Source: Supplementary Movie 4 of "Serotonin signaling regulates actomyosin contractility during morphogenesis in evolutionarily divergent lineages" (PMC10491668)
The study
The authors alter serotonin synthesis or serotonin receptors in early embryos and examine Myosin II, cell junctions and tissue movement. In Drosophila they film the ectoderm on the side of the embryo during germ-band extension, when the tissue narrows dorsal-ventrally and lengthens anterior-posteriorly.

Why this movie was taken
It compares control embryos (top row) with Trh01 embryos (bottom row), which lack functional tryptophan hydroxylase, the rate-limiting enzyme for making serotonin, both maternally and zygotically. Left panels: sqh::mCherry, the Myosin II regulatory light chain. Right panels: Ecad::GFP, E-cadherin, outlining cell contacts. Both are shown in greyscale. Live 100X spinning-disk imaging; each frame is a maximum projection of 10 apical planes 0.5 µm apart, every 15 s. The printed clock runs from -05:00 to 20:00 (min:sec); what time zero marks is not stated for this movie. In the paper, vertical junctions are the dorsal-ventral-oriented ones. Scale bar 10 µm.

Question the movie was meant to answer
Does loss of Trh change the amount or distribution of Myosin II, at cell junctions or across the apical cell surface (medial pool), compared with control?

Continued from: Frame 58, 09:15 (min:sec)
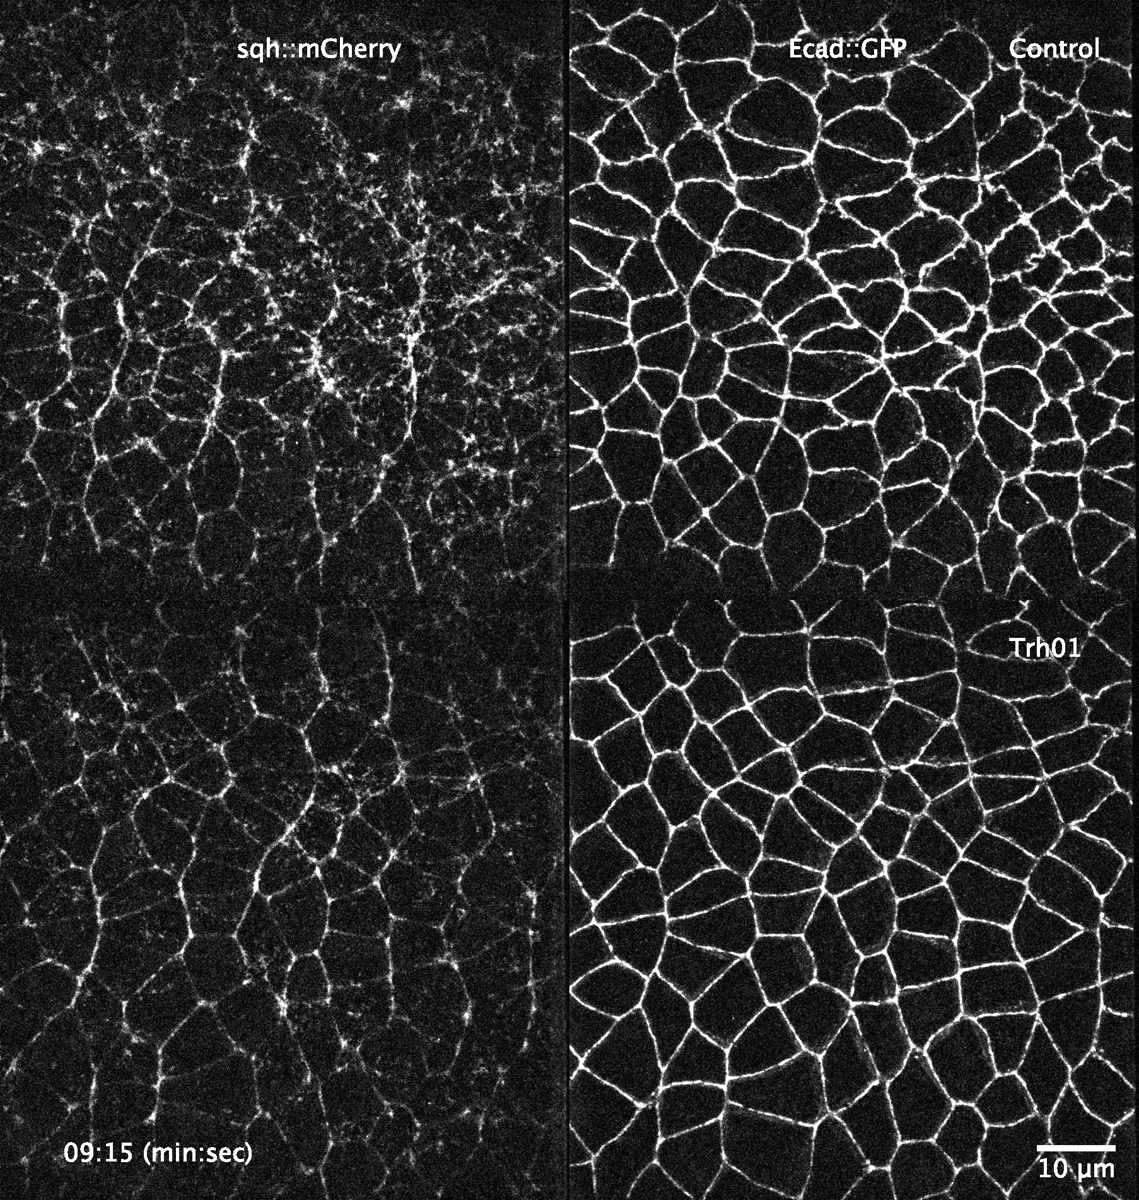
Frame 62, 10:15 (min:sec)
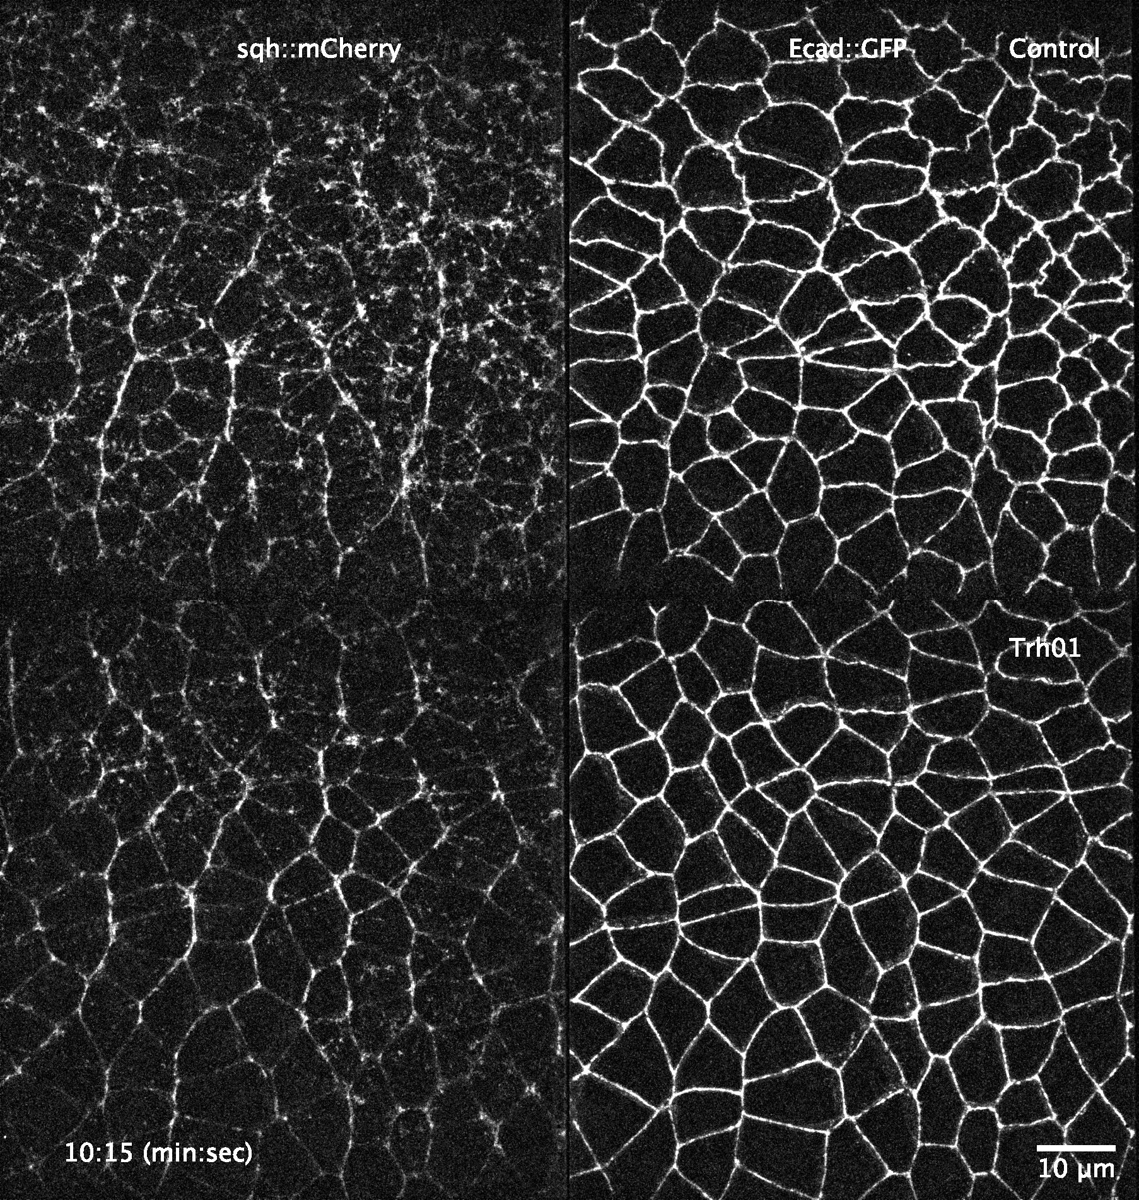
The control ectoderm draws several cells into a rosette-like junction mid-field. Short E-cadherin contacts between neighbouring vertices collapse, mostly between 09:30 and 10:00, until a fan of contacts meets almost at one point. Sqh is concentrated there, at the dorsal end of a vertical cable, and is especially bright at 10:00, so junctional myosin probably drives the collapse, with nearby medial pulses assisting. Just dorsal to the fan, a vertical contact that was still about 1.7 µm long at 09:15 shrinks almost to nothing by 10:15, leaving four cells meeting at a point. Neither junction has yet opened into a new contact. The neighbouring notch smooths within about 30 s, whereas small dorsal cells remain crumpled as medial foci become sparser after a peak at 09:30, suggesting that folds outlast peak contractility.

In Trh01, the mid-field speckles disperse and another weak medial cluster appears more dorsally. Sqh brightens along one mid-field vertical cable, so junctional recruitment stays dynamic while medial myosin remains low and contacts mostly smooth.

In both embryos, dorsal vertices move ventrally by about 2.5 µm, against roughly 1.3 µm further ventrally in the control and 0.5 µm in Trh01, consistent with continuing convergence; outside forces may contribute.

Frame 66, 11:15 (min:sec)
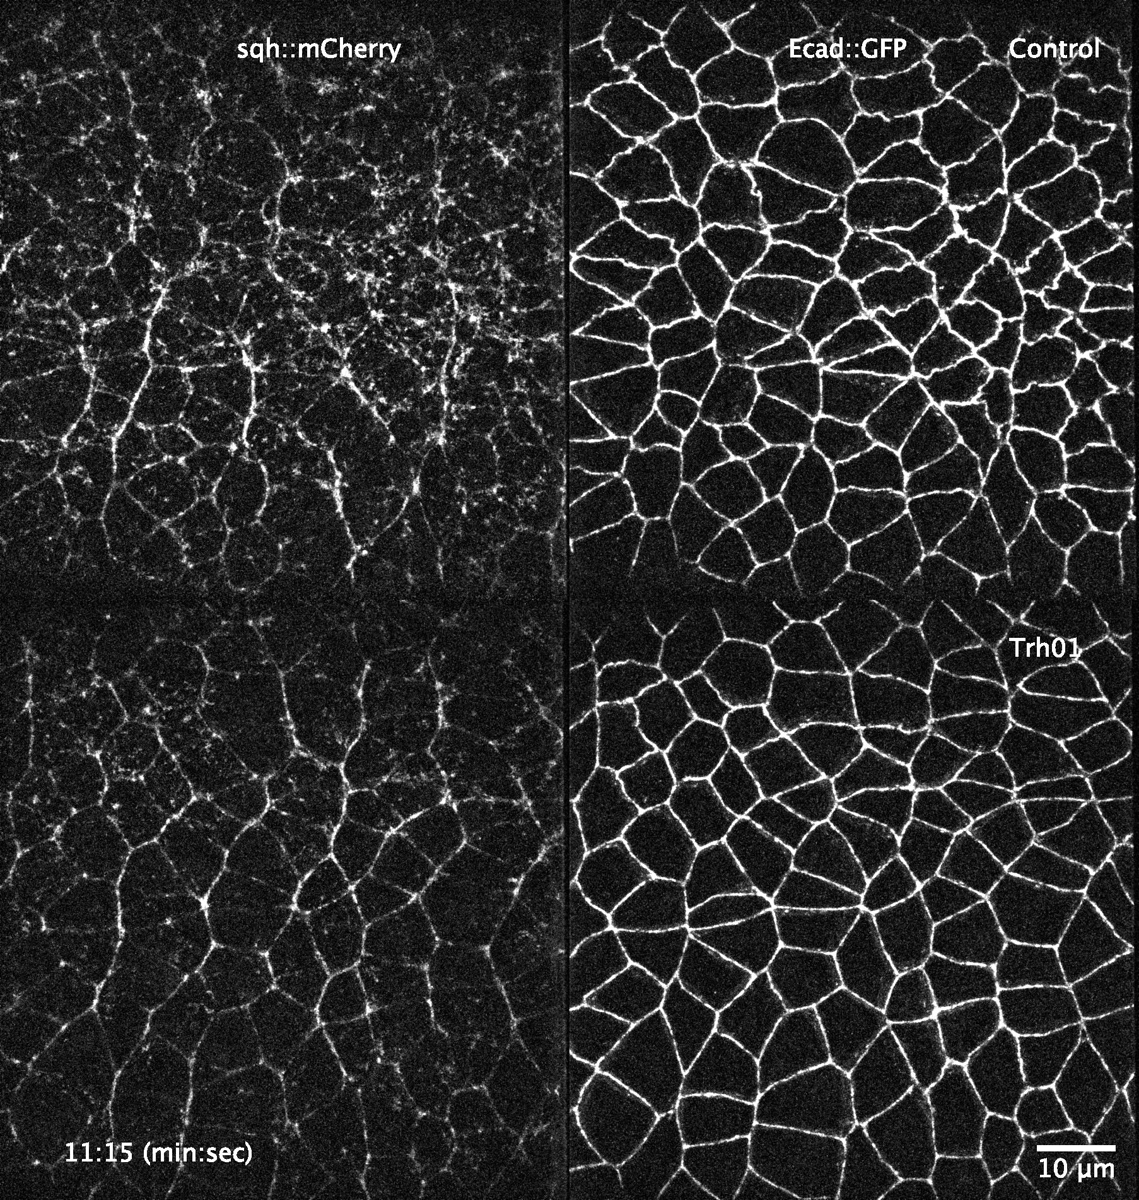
The control mid-field cells complete a neighbour exchange beside the rosette. Where a vertical contact had shrunk to a point, the cells dorsal and ventral of it meet from about 10:30 and share a new contact about 1.7 µm long by 11:15. The rosette's own fan also opens, staying nearly pinched through about 10:45 and then separating into two vertices joined by a short oblique contact. That edge is an earlier contact lengthening again from about 1 to 2 µm, so this vertex itself has not exchanged neighbours. Sqh at the meeting point weakens but persists on the vertical contact just ventral to it, consistent with local contractility easing enough for an edge to lengthen.

Control medial foci flare over the small mid-field cells around 10:45 and remain dense, while a more ventral vertical contact gains a bright sqh line. Another ventral cell widens from a sliver to a diamond as sqh beside it dims, suggesting that its apex relaxes.

Trh01 again shows only weak dorsal speckles, but one vertical sqh cable becomes more continuous across several cells. A new contact that opened about a minute earlier has grown to almost 2 µm. Its contacts stay smooth and shift about 1–3 µm, so junctional myosin, intercalation and flow persist despite the medial deficit.

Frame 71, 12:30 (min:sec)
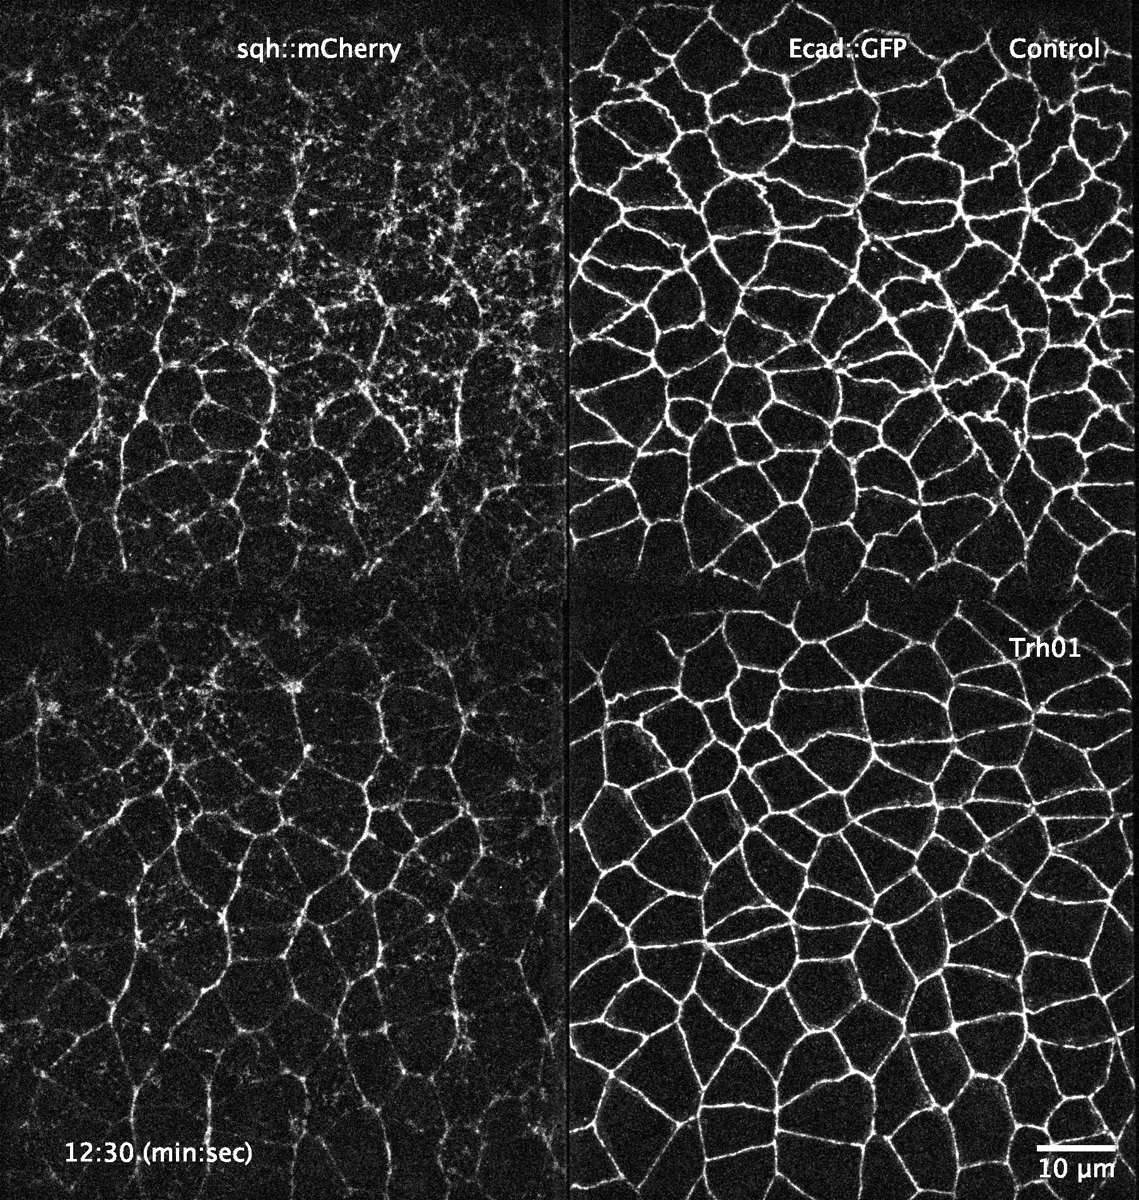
The Trh01 ectoderm now shows that its weak medial myosin can still deform cells. A speckled sqh cluster appears over the small dorsal cells by about 11:30 and persists to 12:30. One apex there narrows markedly from 11:30–11:45, its E-cadherin outline becoming kinked, and a neighbouring contact arches. Contraction therefore still reaches adherens junctions without serotonin synthesis, so the defect probably lies in how much or how widely myosin is recruited; compression by neighbours could also narrow the cell. Elsewhere, Trh01 contacts stay smooth and thin vertical cables persist, with one bright sqh spot at a dorsal cable.

The control spreads foci over more dorsal apices, while dense sqh surrounds cables at the faster-moving end. Crumpling extends to a more ventral contact there, and small dorsal apices remain compressed. The new contact beside the rosette lengthens to about 2.4 µm, so that neighbour exchange is holding, while the fan itself remains a cluster of short edges.

Trh01 dorsal vertices shift about 2 µm ventrally, against 1–1.5 µm further ventrally, so convergence continues, possibly aided by outside forces.

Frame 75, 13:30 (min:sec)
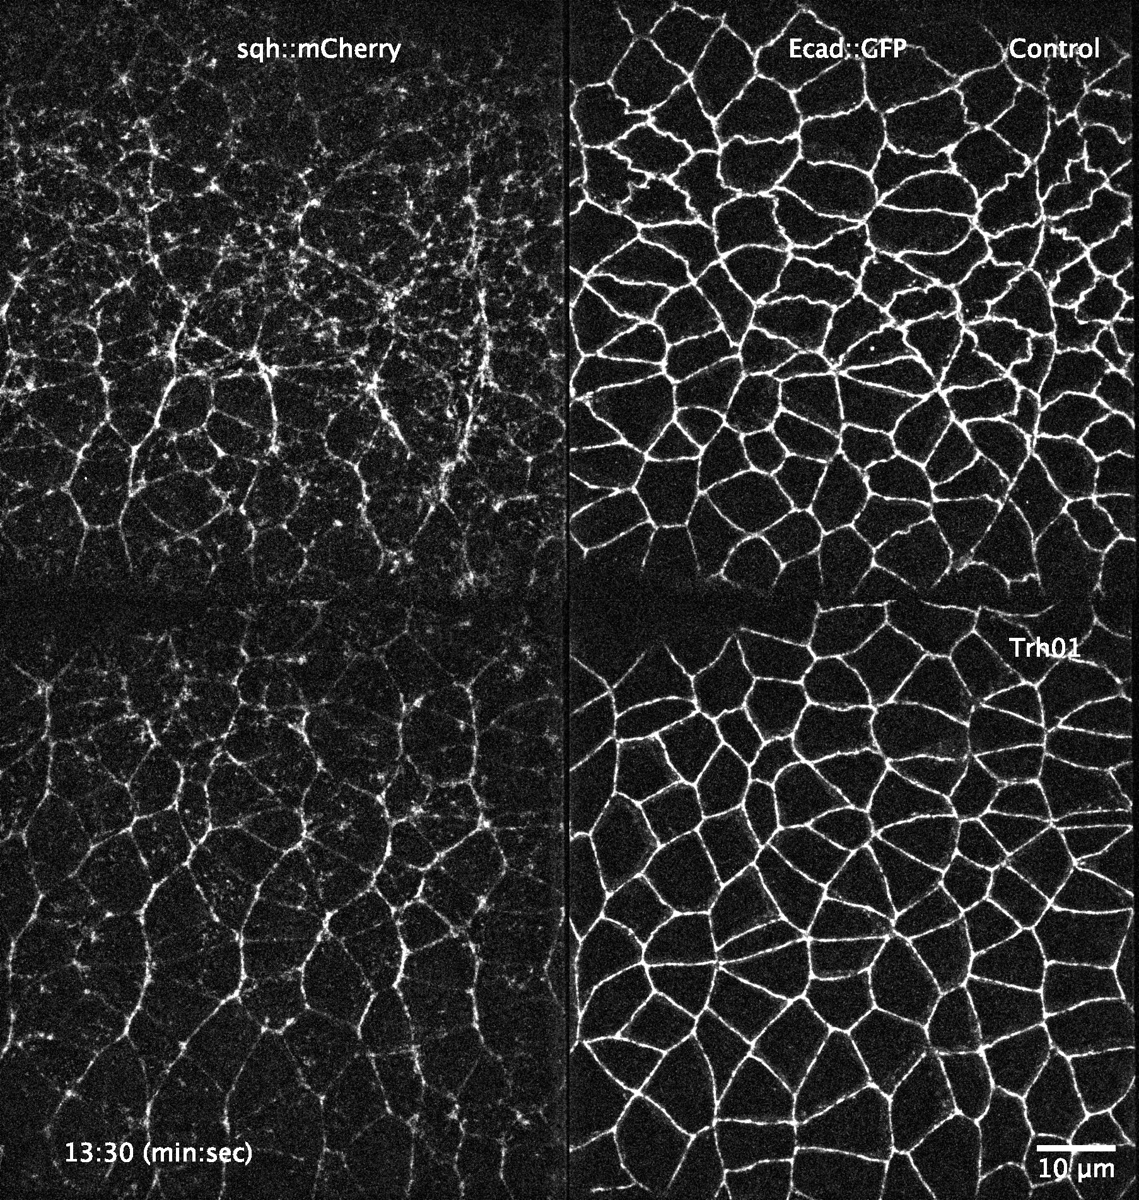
The control ectoderm now concentrates myosin into strong junctional cables while keeping its medial network active, though medial foci thin somewhat by 13:30. By 13:15, sqh brightens sharply where a vertical cable meets a point of converging E-cadherin contacts mid-field. The short edges between these contacts, up to about 2 µm long at 12:30, are gone by 13:30, so cable tension has probably tightened the fan into a rosette-like vertex that has yet to open. The new contact dorsal to it persists. At the faster-moving end, sqh forms a longer, brighter vertical line beside dorsal contacts that remain crumpled, possibly by medial myosin flowing onto the junction or by separate local recruitment.

Trh01 relaxes from its dorsal pulse. Its sqh cluster thins unevenly, the arched contact straightens by about 13:00, and the kinked outline is nearly smooth by 13:15. Recovery alongside declining myosin supports active contraction as the cause of that deformation. Trh01 vertical cables persist and several become more continuous, so its medial pulses remain weaker and more isolated while junctional polarity holds. Tracked Trh01 contacts move about 2.4 µm along the anterior-posterior axis, twice the distance in the control, whose flow is slowing.

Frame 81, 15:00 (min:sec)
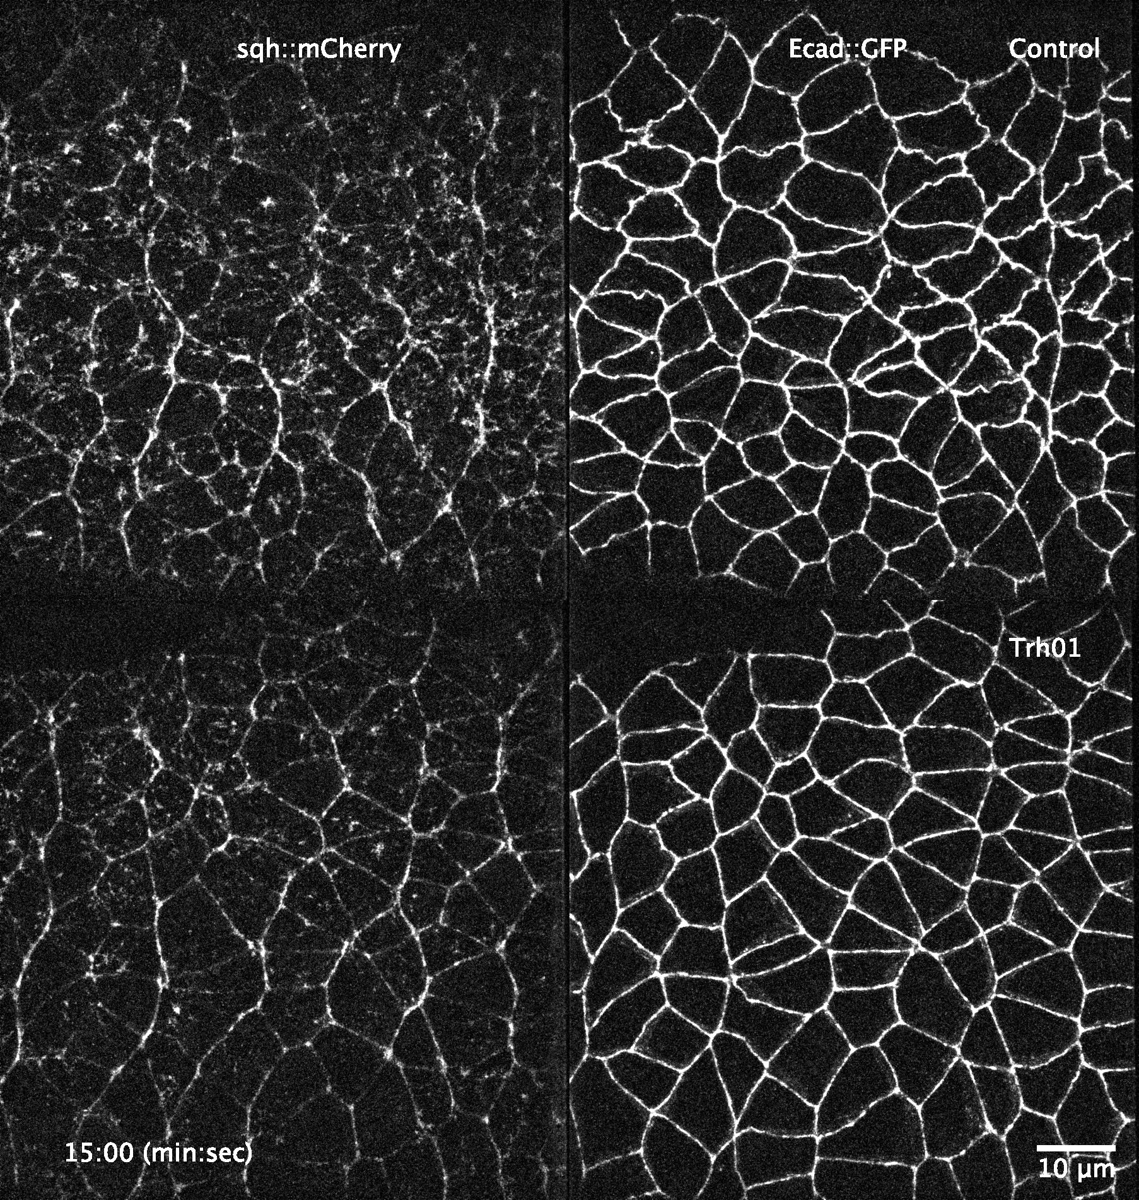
The Trh01 ectoderm fires another brief dorsal pulse that bends junctions. Medial sqh speckles gather over the small dorsal cells around 14:00–14:15, a nearby E-cadherin contact turns jagged around the same period, and the cluster then thins and the contact partly smooths by 15:00. As in the earlier dorsal pulse, actomyosin appears well coupled to adhesions but contracts weakly and locally. Further along the sheet, Trh01 begins another neighbour exchange: where a vertical contact has shrunk away, the cells dorsal and ventral of it now share an edge of about 1 µm. More ventrally, a fan of Trh01 contacts that met almost at one point starts to separate by 15:00, linked by a short, slightly wavy contact.

The control straightens a long vertical contact line at the faster-moving end beneath a continuous sqh cable, probably under multicellular tension, while cells beside it stay crumpled. Crumpled dorsal cells at the opposite end become smoother even though dense medial foci remain nearby, so folding does not simply track local myosin. The mid-field fan stays gathered as its sqh weakens.

Control anterior-posterior flow has nearly stalled, at about 0.5 µm per minute, while Trh01 continues at almost 2 µm per minute.

